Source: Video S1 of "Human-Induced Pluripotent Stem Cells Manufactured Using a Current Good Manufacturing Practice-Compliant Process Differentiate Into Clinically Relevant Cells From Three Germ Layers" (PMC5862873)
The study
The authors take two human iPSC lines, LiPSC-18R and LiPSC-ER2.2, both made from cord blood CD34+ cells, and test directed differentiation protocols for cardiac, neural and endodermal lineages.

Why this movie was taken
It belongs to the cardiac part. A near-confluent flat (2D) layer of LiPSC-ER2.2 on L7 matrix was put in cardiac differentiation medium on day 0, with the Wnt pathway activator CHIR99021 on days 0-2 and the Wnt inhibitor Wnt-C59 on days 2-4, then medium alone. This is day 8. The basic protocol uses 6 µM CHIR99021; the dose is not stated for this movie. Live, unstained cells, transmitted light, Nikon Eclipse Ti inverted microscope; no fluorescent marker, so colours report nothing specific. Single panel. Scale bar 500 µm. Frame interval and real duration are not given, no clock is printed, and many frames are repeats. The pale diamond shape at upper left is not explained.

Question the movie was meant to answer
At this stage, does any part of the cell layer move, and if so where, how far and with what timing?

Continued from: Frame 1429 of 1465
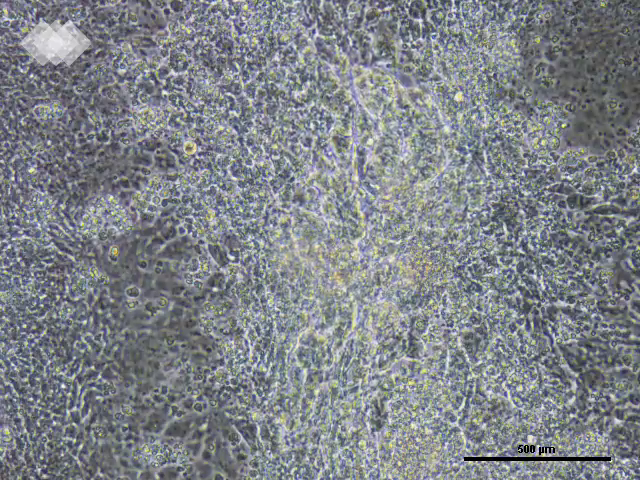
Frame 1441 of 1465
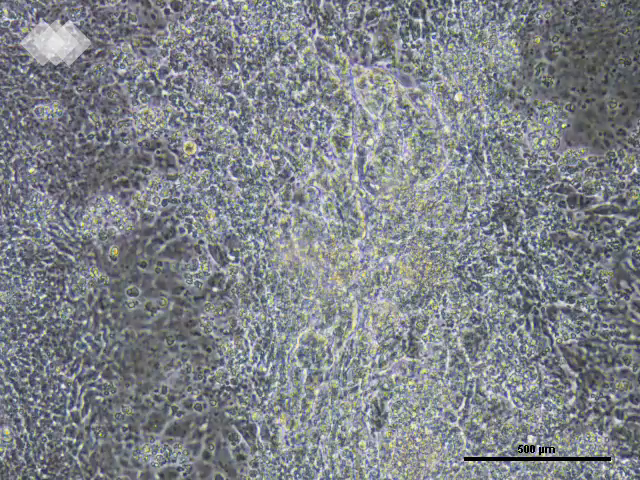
The central tissue is at rest between beats. The packed cells beside the main strand lie within half a micrometre of their usual resting place, and the tissue under the arch is about 1 µm from its own, with no new movement in either. Fine texture is redrawn across the whole layer at the last frame, including around the small bright cell in the thin area, the rounded cells on the flattened layer and the elongated bundles, so it is image refresh.

The band returning to the same place after every contraction shows that its shortening is fully reversible and that the surrounding cells and matrix hold it elastically. At the established spacing of about 120 frames, the next beat would not be due yet.

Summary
Wnt activation and then Wnt blockade were meant to steer these iPSCs through mesoderm toward heart muscle, and by day 8 part of the layer beats. In other work with a similar two-step Wnt protocol, contractions were first seen on day 7 (PMC6831300). The layer had become uneven: thick central tissue crossed by long strands, flattened cells in thinner areas, and elongated bundles near the edges. Only the centre contracts.

A band of tissue along the main central strand shortens and fully recoils twelve times. Cells beside the strand's upper part move about 10–11 µm along it, while the far part of the band moves about 3 µm the opposite way, so the band draws together from both ends. This fits coupled cardiomyocytes shortening as calcium rises and being pulled back by neighbours and matrix as it falls. A second patch, under the arch and across the oval it encloses, contracts later and only after every second beat. Image refresh redraws texture about every 90 frames without moving anything, and it is separate from the beats.

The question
Yes. The main moving region is at least 1.2 mm long and about 0.35–0.4 mm wide. Its largest displacement, about 10–11 µm, is roughly a cell's width and nearly the same each time. The first contraction is under way at the start; the other eleven begin near frames 133, 253, 367, 484, 616, 742, 856, 979, 1099, 1222 and 1342, about 120 frames apart. Each rises within about 15 frames, is half relaxed about 15–24 frames after its peak, and is followed by a long rest. The arch patch moves 3–4 µm from each side, usually 20–30 frames after the main band and once nearly 50, following the second, fourth, sixth, eighth, tenth and twelfth beats. The round refractile cell, thin areas and elongated bundles do not move with the beat. Beating is therefore rhythmic and local, but without a clock its rate per minute is unknown. Movement alone does not identify the cells, though cardiomyocytes are the likeliest source.

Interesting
The arch patch follows the main band 2:1. It may recover too slowly, or receive too little current where tissue thickness changes, a known cause of rate-dependent block (PMC5874259). A separate pacemaker at half the rate is possible but would probably drift. I am confident of the alternation, not its cause. Fast voltage or calcium imaging while pacing the band more slowly would test this: recovery of every beat would favour rate-dependent block.

The central strand and arch enclose an oval about 300 by 400 µm. The strand is carried about 5–6 µm with the muscle beside it, so it may be a passive fold or a stromal or endothelial cord. Confocal stacks stained for cardiac troponin T, CD31 and vimentin would separate these.

Beating tissue meets quiet, thin cells at stable borders. The same Wnt treatment may have given different fates, perhaps through local density, or muscle may have pulled together earlier. Mapping troponin T, SOX17 and OCT4 at several seeding densities, with earlier time-lapse, would test both.

